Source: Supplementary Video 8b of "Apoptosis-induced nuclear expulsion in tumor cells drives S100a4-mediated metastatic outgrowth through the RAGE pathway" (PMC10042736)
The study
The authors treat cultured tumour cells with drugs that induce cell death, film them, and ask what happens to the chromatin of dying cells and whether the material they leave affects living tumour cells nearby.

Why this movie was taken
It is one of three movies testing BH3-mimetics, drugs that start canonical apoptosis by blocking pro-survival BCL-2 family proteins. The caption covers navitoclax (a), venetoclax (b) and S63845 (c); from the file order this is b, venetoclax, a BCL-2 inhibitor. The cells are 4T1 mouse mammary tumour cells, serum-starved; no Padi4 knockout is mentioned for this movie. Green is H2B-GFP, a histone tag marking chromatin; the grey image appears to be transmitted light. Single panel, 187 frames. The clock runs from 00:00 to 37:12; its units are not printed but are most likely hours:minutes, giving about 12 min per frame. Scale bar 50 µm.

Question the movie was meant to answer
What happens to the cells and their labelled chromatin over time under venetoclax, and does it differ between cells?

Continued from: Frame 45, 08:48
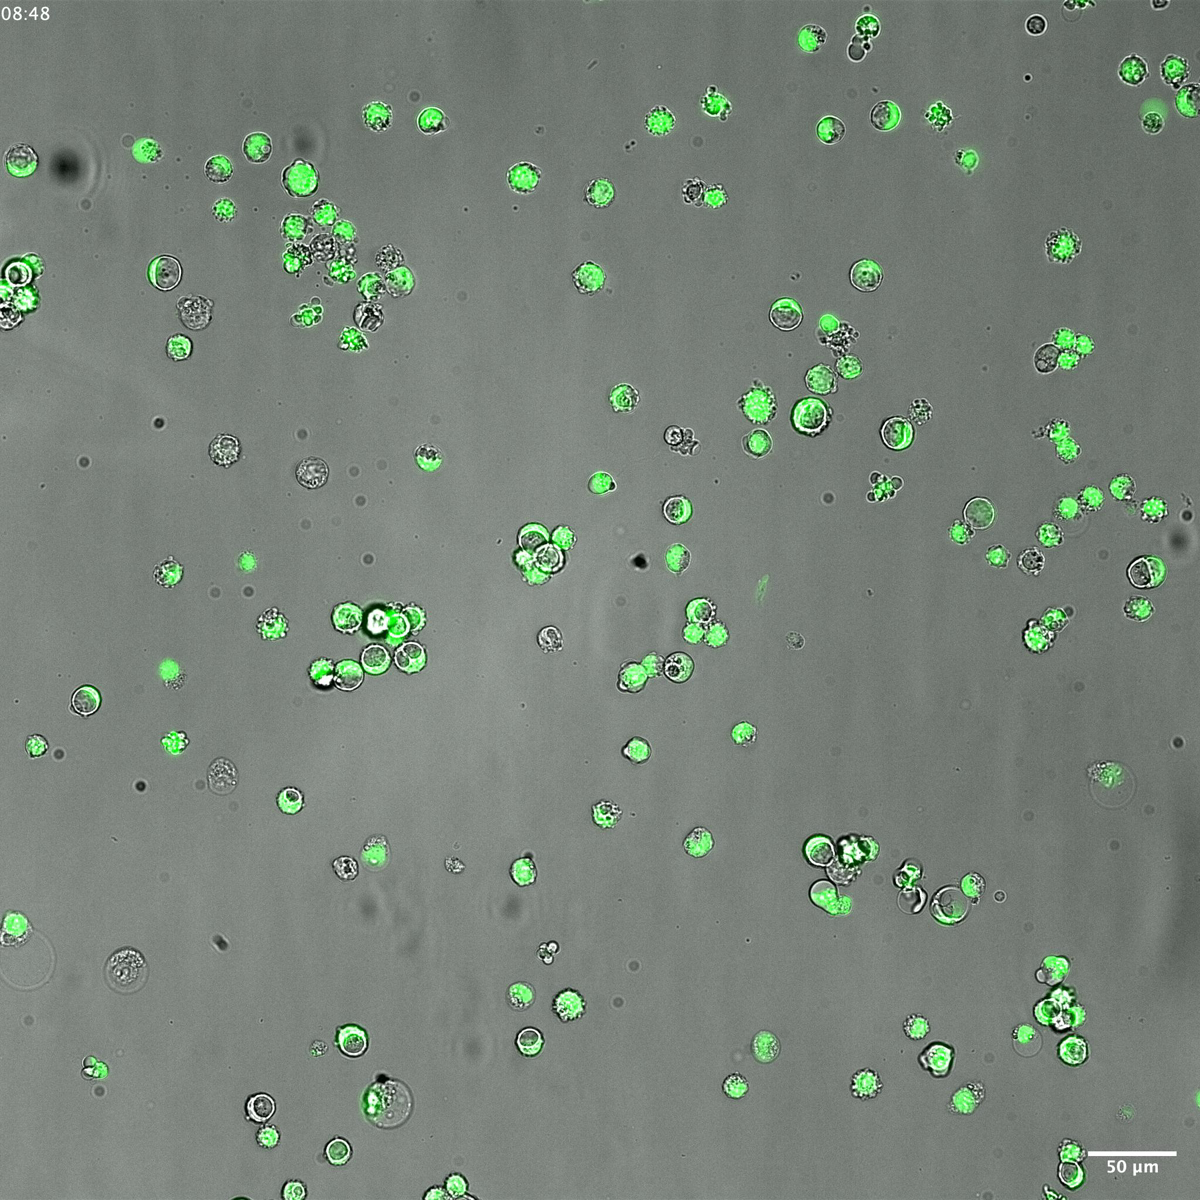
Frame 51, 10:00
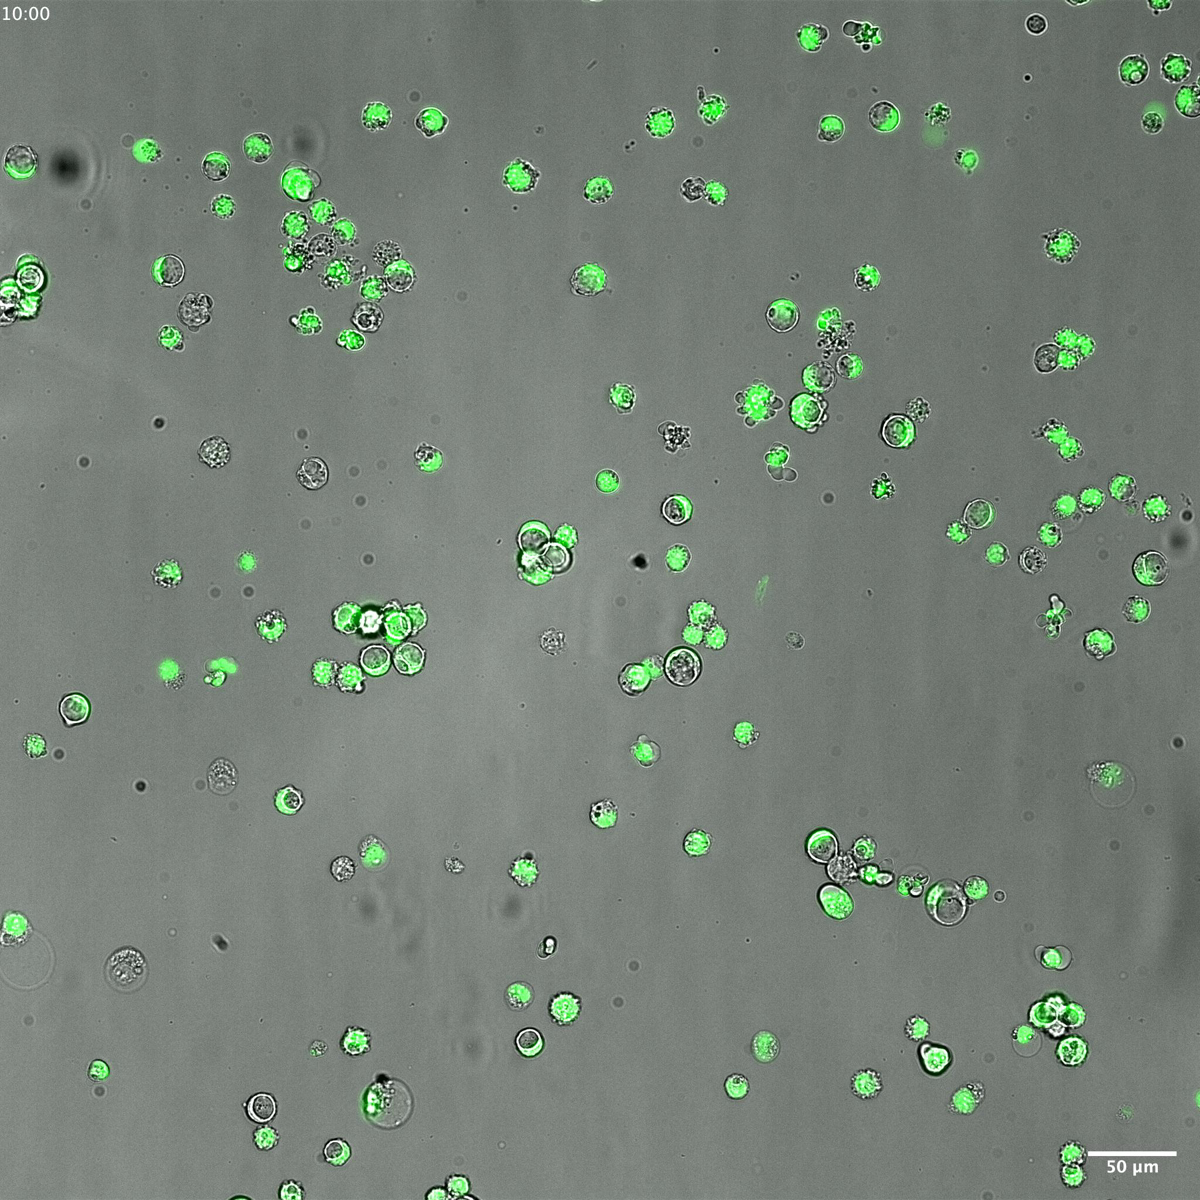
A second cell releases chromatin material near the top right. A knobbly, lobed cell dims between 09:12 and 09:24 while a faint H2B-GFP cloud appears outside it, and by 10:00 this is a distinct round sphere resting against the granular remnant. Membrane failure that lets tagged histone or decondensed chromatin swell outward fits best. The earlier cloud in the upper-right corner is still attached to its remnant but smaller and fainter, so material is leaking or dispersing slowly; the overall H2B-GFP signal of the field does not fall, which argues against bleaching.

Apoptosis-like breakup also continues. In the group right of centre, the large knobbly cell enlarges its surface lobes while H2B-GFP resolves into bright spots, suggesting chromatin condensation or nuclear fragmentation; its smaller neighbour also becomes lobed by 09:48. A cell in the pair at the right splits into several bodies between 09:24 and 09:36, with H2B-GFP in only some.

Vacuolation remains reversible: one vacuolated cell upper right of centre shrinks and turns knobbly by 10:00, while a large upper-left cell gains a vacuole. Some lobed cells compact, but as the corner cell showed, compaction can precede lysis, so it does not mark survival.

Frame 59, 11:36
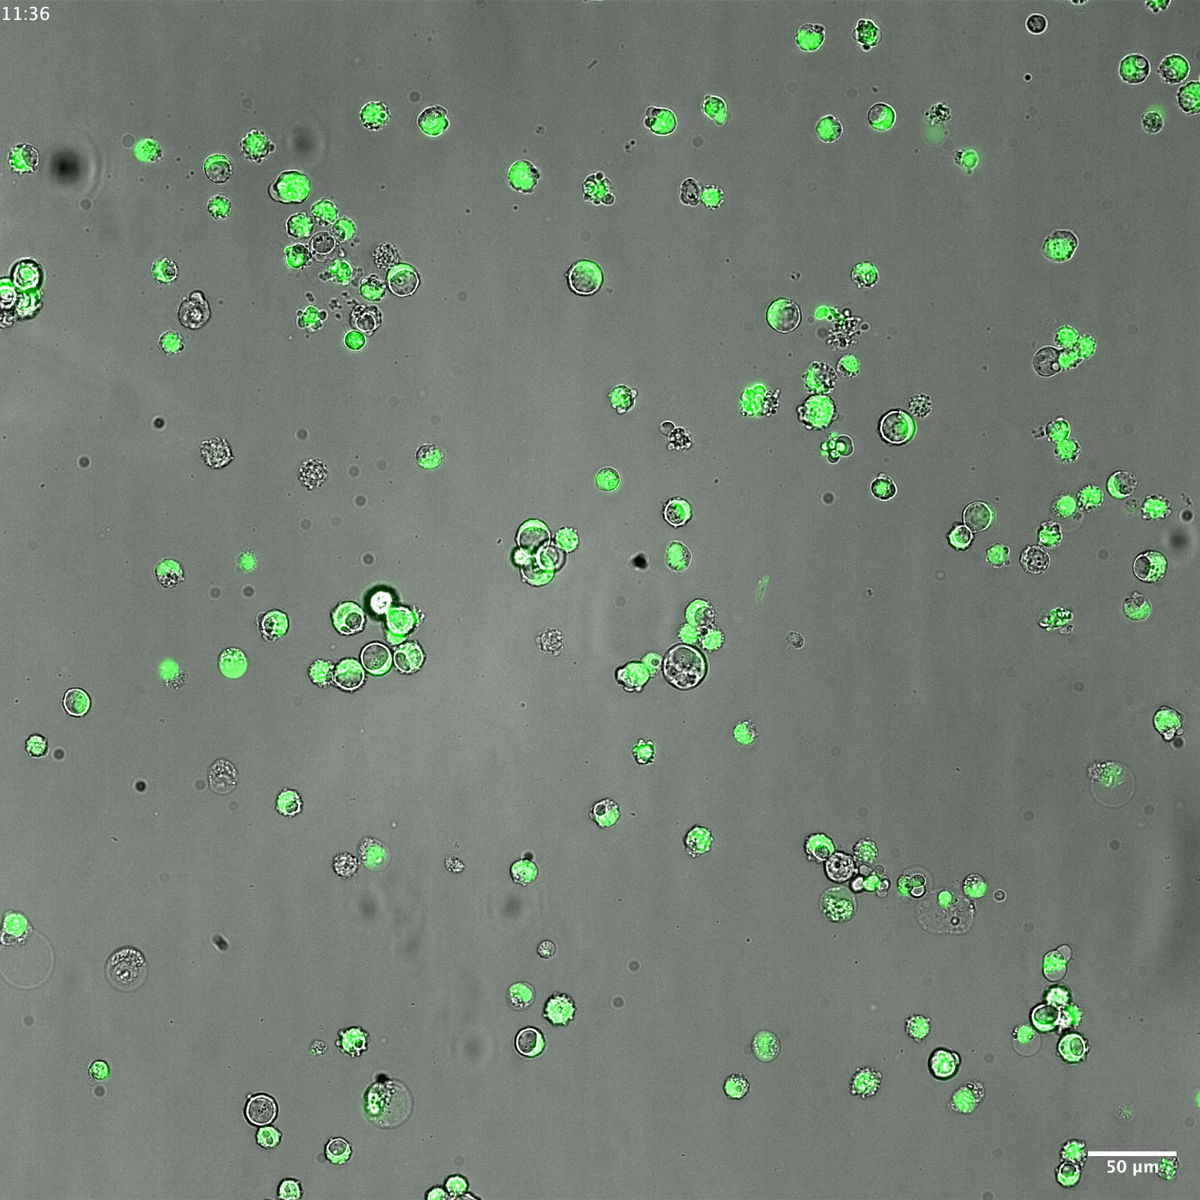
Nuclear condensation and membrane failure now separate in time. In the lower-right chain, the large vacuolated cell first gathers its thin H2B-GFP rim into one small compact mass, by about 10:36; only at about 11:00 does it abruptly lose its refractile edge and become a pale, granular ghost. The nucleus therefore condensed before the plasma membrane failed, and it stays compact afterwards, so lysis does not by itself release chromatin. Its smooth neighbour, the cell that was multilobed earlier and had rounded up by 10:36, turns granular and paler with patchy H2B-GFP between 11:24 and 11:36, so budding, rounding and sudden membrane failure followed one another in one cell.

Contractile fragmentation continues in a budding cell right of centre: H2B-GFP is in several lobes by about 10:36, suggesting that the nucleus is dividing among buds.

Near the top right, the dying cell keeps losing H2B-GFP while the released sphere beside it persists, and the older cloud in the corner continues to fade.

Many others still switch states: a lobed cell at the top and another left of centre compact, and a knobbly cell above centre becomes smooth and vacuolated.

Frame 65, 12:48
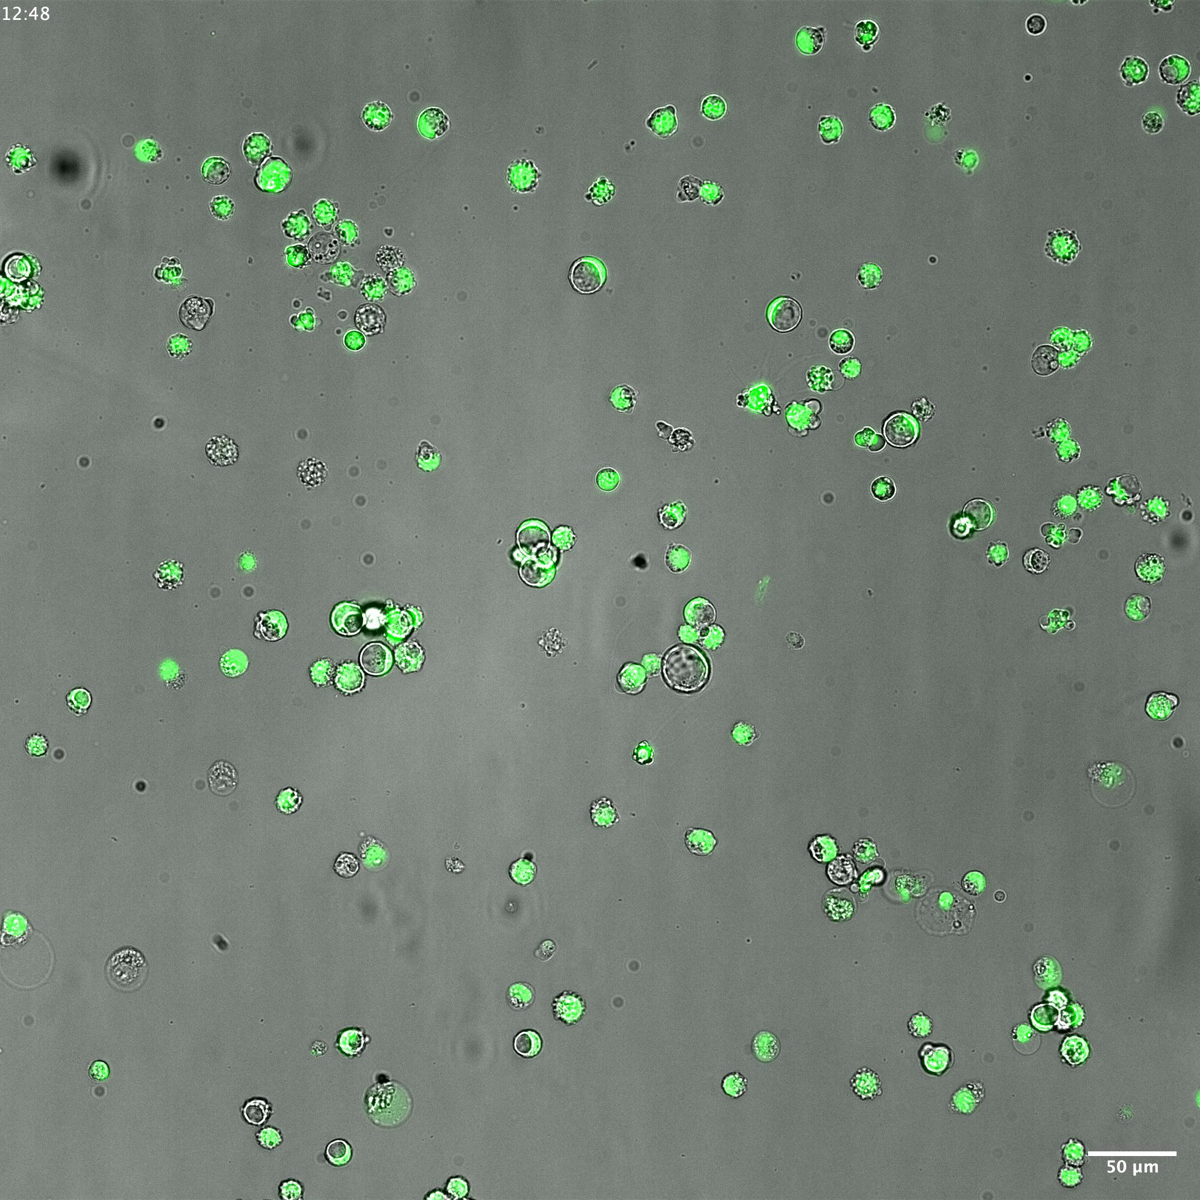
Chromatin loses its nuclear confinement in another dying cell, this time within an already swollen volume. In the balloon near the lower edge, the concentrated H2B-GFP patch fades and from about 12:00 a diffuse signal fills much of the balloon, brightening through 12:48. Nuclear-envelope failure with chromatin decondensation, or histone detaching from DNA, would fit; the sharp edge suggests that the outer membrane still holds the material in. This cell ballooned about five hours earlier, so osmotic swelling and loss of nuclear confinement can be far apart in time.

In the lower-right chain, a lobed cell turns granular and dimmer by 12:48 as a small diffuse H2B-GFP blob appears beside it, a further release. In the upper-left group, an H2B-GFP-negative cell loses its vacuole between about 11:48 and 12:12 and becomes pale and granular; whether its membrane has failed is unclear. Meanwhile, a knobbly cell at the right breaks into lobes, consistent with apoptotic contraction.

Vacuolation still reverses: another upper-left cell loses its vacuole within about 24 minutes and becomes knobbly, its H2B-GFP spreading back from a crescent. That supports mechanical displacement of the nucleus rather than irreversible chromatin margination.

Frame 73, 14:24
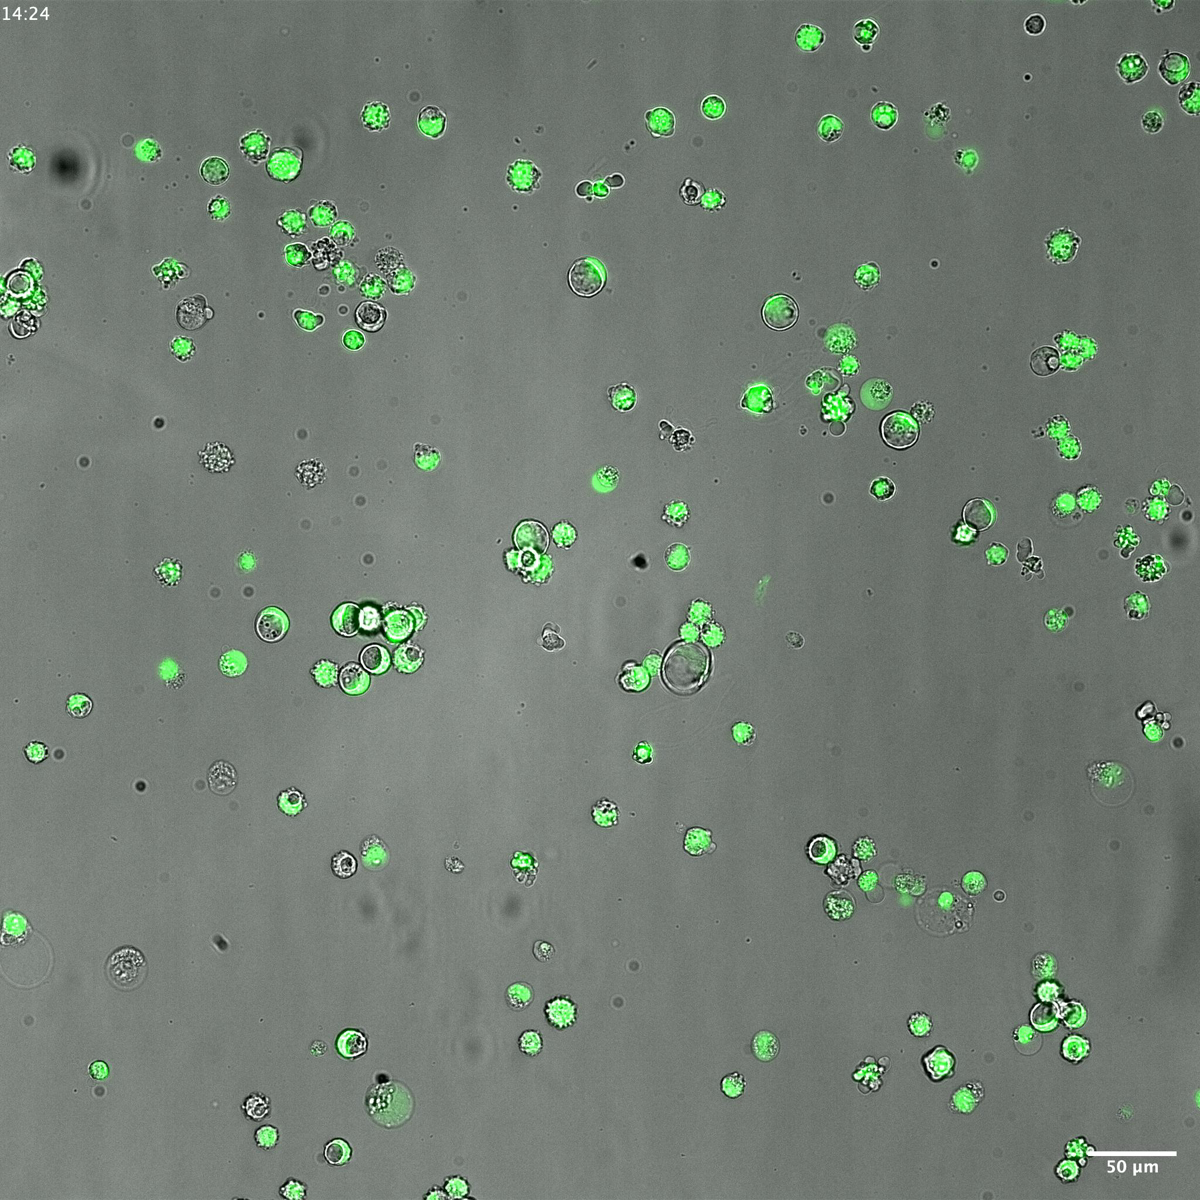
Budding, rounding and membrane failure now follow one another in several cells. Above centre, the cell that budded until 08:00 and then stayed smooth for nearly five hours turns granular at 13:24, and by 13:48 a bright, rounded H2B-GFP cloud sits outside it: chromatin material has left the cell body within about 24 minutes. In the group right of and above centre, a lobed cell rounds up by 13:12, swells from 14:12, and by 14:24 is a pale sphere filled with diffuse H2B-GFP. A smooth cell above them, rounded after its 07:12 breakup, becomes granular and diffuse from about 13:36. Rounding after budding therefore looks like a late step toward lysis, probably as contraction stops and water enters, rather than recovery.

Contraction is still under way in the largest cell of this group, which throws out many buds by about 13:36 while its H2B-GFP separates into bright clumps. Near the top, another cell draws out into three joined lobes, with H2B-GFP mainly in the middle one, so lobing need not distribute chromatin evenly.

Vacuolation still reverses in a cell of the central group, while a lobed cell left of centre becomes smooth and vacuolated.

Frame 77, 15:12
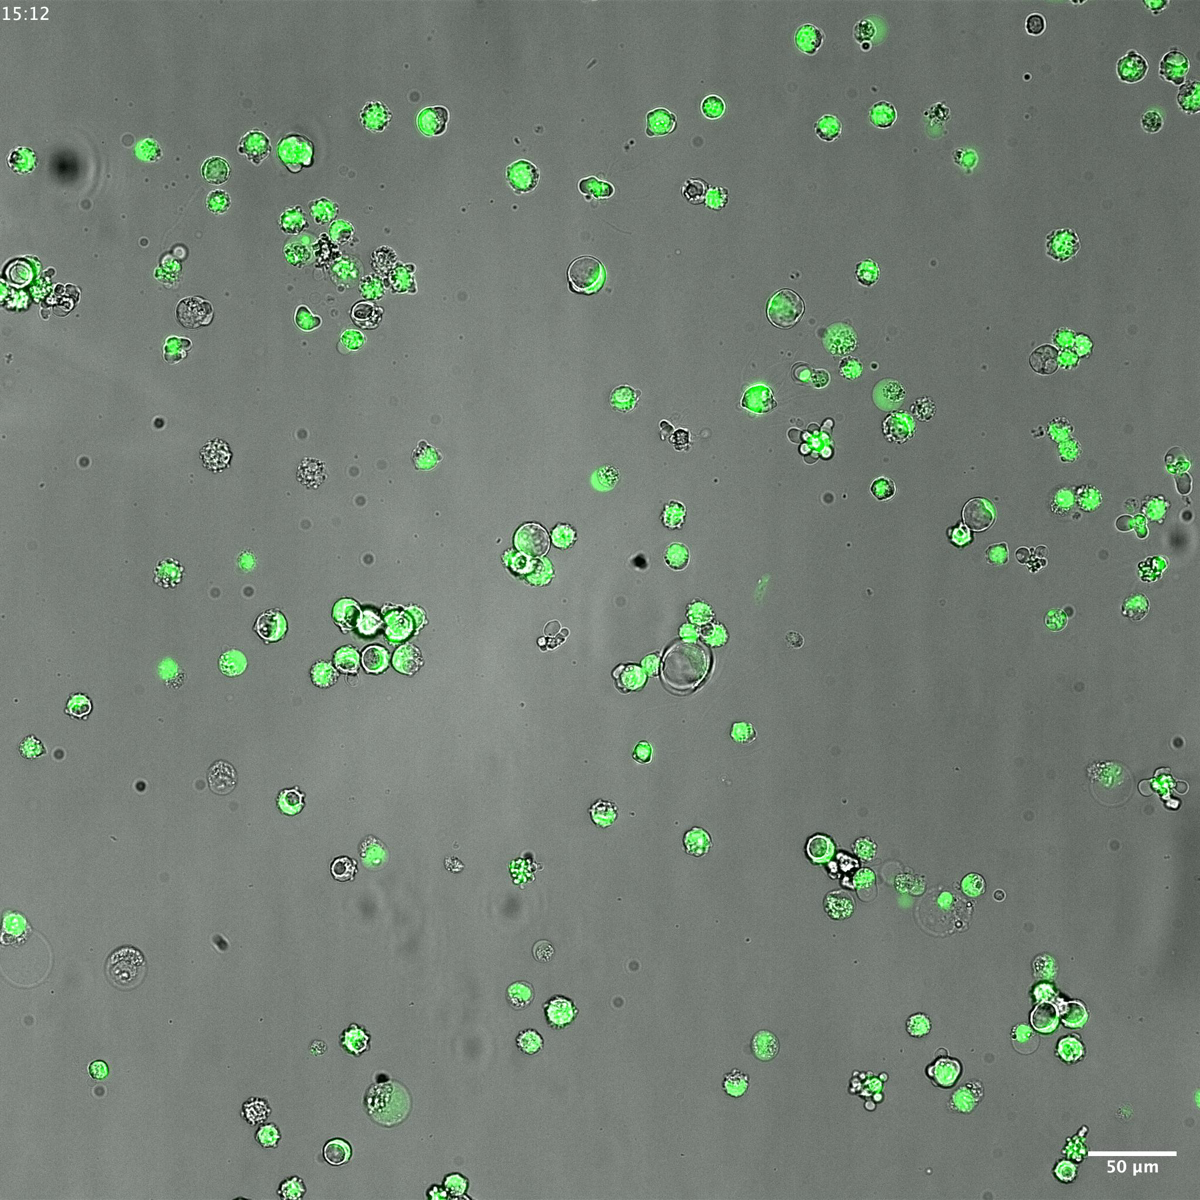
Contractile breakup intensifies in several cells while others release chromatin. The budding cell right of and above centre becomes a rosette of round buds around bright H2B-GFP clumps by 15:12, and similar rosettes form near the lower right and at the right edge. This fits nuclear fragmentation with cortical contraction pushing out buds that are still attached, although many carry little chromatin.

Near the top right, a bright, granular cell loses its concentrated H2B-GFP as a diffuse cloud appears beside it, in a single interval between 14:48 and 15:00. The labelled area grows by about half at once and then stays, so this is release or ballooning through a failed membrane rather than a change of focus. In the upper-left group, two cells begin to fail at 15:00 to 15:12, their H2B-GFP spreading into a pale surround. The sphere beside the rosette keeps its diffuse H2B-GFP, so its outer boundary still limits escape.

The three-lobed cell near the top pulls back into a two-lobed body; its parts are evidently connected. Vacuolated cells near the rosette and lower left turn knobbly, again showing that vacuolation reverses.

